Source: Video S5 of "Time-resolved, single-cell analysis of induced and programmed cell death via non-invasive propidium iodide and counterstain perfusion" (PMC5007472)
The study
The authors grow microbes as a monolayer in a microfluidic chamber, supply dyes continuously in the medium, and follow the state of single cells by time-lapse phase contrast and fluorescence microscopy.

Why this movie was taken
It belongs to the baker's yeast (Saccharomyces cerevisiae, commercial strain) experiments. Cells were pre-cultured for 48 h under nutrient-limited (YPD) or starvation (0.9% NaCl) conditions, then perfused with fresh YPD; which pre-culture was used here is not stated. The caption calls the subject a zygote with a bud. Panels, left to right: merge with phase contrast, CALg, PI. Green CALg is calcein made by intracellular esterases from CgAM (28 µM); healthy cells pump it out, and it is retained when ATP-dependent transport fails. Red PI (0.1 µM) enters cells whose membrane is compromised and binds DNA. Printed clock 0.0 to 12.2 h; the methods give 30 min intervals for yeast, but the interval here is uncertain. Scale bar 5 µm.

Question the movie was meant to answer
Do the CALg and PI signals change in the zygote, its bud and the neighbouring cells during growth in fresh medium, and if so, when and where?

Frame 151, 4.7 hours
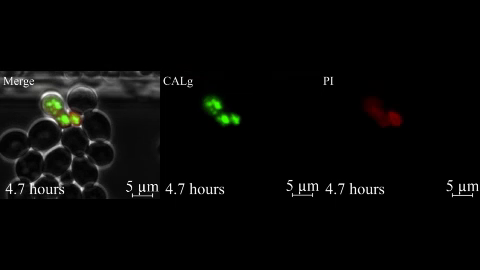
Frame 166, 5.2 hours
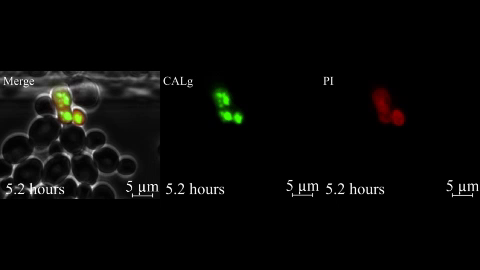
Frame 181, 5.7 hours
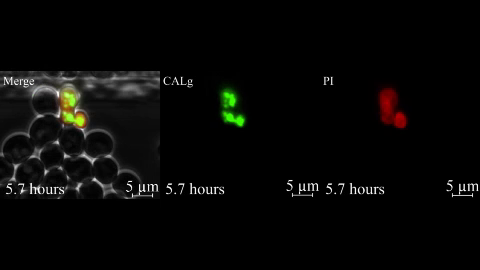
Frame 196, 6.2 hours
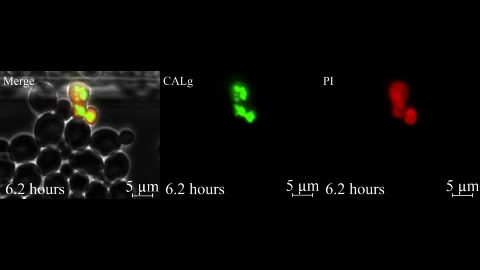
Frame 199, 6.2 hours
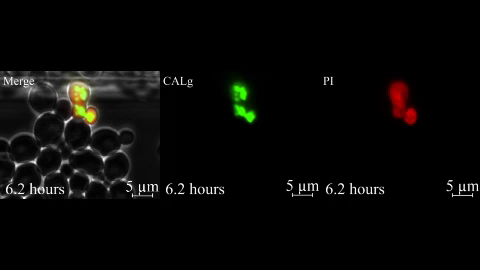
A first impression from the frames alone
The PI order follows compartment size, so the bud may not have died first. Seen: at 4.2 h PI is strongest in the small bud, weaker in the middle lobe and barely visible in the large lobe. The large lobe takes the lead by 6.7 h and is near the display ceiling by 7.7 h. The notes and caption read the early gradient as death starting in the bud. Inference: if all three compartments became leaky in the same interval, a small bud would still brighten first, because it has more surface per volume and less nucleic acid to fill. A large compartment would start slowly and end brightest. PI at only 0.1 µM makes supply-limited filling plausible, since nucleic acid can bind far more dye than the nearby medium holds. The later crossover is expected from this model without any bud-first death.

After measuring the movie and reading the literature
Compartment size alone does not explain bud-first dye
In one dying yeast zygote the death dye is first seen mainly in the newest bud and fades with distance along the zygote, while a lobe of similar size to the bud lags, so position fits the first image better than size does, but one image per half hour cannot show which part died first.

Did the bud of this zygote die first, or does a small compartment simply brighten sooner? The order of death cannot be settled here: fresh images come about every 30 min, and fits of one shared against separate onsets are mixed. Disc means favour separate onsets (AICc 64.3 against 78.2), integrals show no preference (90.5 against 91.5), and treating the zygote body as one compartment favours a shared onset (86.6 against 90.9).

The reader's pattern is real. PI is absent at 3.7 h. At 4.2 h it is 51 in the bud, 19 in the middle lobe and 4 in the large lobe. The large lobe leads in mean brightness by 6.7 h and in total signal by 4.7 h.

Size alone fits the first image poorly. The middle lobe later has the same PI area as the bud (147 px each), yet is 2.7 times dimmer at 4.2 h. PI also falls along the zygote body with distance from the bud. This is not blur: at 10-12 px from the bud centre the signal is 16.4 toward the zygote and 0.5 on the free side. By 4.7 h the body is nearly even. Surface-driven filling of spheres should give projected brightness independent of radius (inference). Smallest-first order appeared in 0 of 2 attached groups measured in other movies: one S3 pair of near-equal size shows the daughter alone positive, and in S6 the largest part leads. The S6 group is also not bud-led, so bud-led entry is not a general rule.

The reader's caution stands in part. Slow filling is ordinary in this paper: Fig. 6a shows PI rising for many hours in one cell. The later crossover therefore says nothing about death order. Calcein is already similar in all three parts at 4.2 h, so loss of function is not seen to start in the bud. A display offset would further weaken the kinetic case.

The best account, at about even odds, is first PI entry at or near the new bud, with dye or damage reaching the body within the same half hour. Entry site, route and cause are untested. This is close to the authors' caption and Fig. 5. Zygotes lysing with a small bud are known in wsc1 mutants, and single-site PI entry in Candida. What remains is a measured equal-size lag and body gradient in one zygote, plus a small correction: the dead bud in Fig. S9d is probably the fourth, not the third.

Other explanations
1. Reader's model (shared onset, small parts brighten first because of surface per volume and scarce dye): about 20%. For: integral fits do not reject a shared onset and one prefers it; PI filling is slow, both here and in Fig. 6a, where one cell's PI climbs for many hours, and in Fig. 5c; after 4.7 h the large lobe's integral grows about 1.4-4 times faster than the bud's between 4.7 and 6.7 h, as a larger surface would. Against: middle lobe of equal size lags, gradient within one body, geometry too weak, S6 lower has the opposite order. A universal 0.1 uM limit of hours is also unlikely: in S3 lower PI reached about 60% of its plateau by its first positive image and 86% by the next (45k, 65k, then 72-75k, unsaturated), though display gain and cells differ.
2. Shared energy failure (even CALg at 4.2 h), then leakage staggered with the bud first: about 20%; inseparable from the preferred account at 30 min.
3. Display offset, focus or contrast makes the order: about 10%. The large lobe lies at the chamber wall. Blur itself is excluded as the source of the body gradient; an offset is not excluded.

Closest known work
Nearest: PMC5007472 (opened), the source itself: bud-first caption, PI near the neck in Fig. 5. Left as new: only the measured equal-size lag and body gradient in one zygote, and the failed size test.
PMC8703914 (opened, passages): wsc1 mutant zygotes lyse, generally with a small bud. Same stage; differs in being mutant, and the passages read give no PI timing between bud and body.
PMC2568956 (opened, passages): in Candida albicans treated with histatin-5, PI enters at a single site and spreads rapidly. Same local entry; differs in species, cause and time scale.
PMC5333355 (opened, passages): uneven PI in peptide-treated Candida suggests local entry; no bud order.
No paper testing compartment size as the cause of PI order in yeast turned up (titles and abstract openings only).

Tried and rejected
Display-offset estimate from pixel regressions scattered from -55 to +68 across pairs (pairs with the 4.2 h image: -6 to 14), so an offset is neither shown nor excluded. Bud linear back-extrapolation gave 3.1-3.4 h in means, before the PI-negative 3.7 h image, so it was not used as an onset; the large lobe gave about 4.1-4.2 h, but only under zero offset. Onset fits have 12 points and 5-6 parameters, with mixed results, so they no longer carry the argument. Clipped values after 7.2 h were not fitted. Whole-panel maxima in a check's table include printed text and were discarded. S4 PI kinetics saturate and the mask catches text.

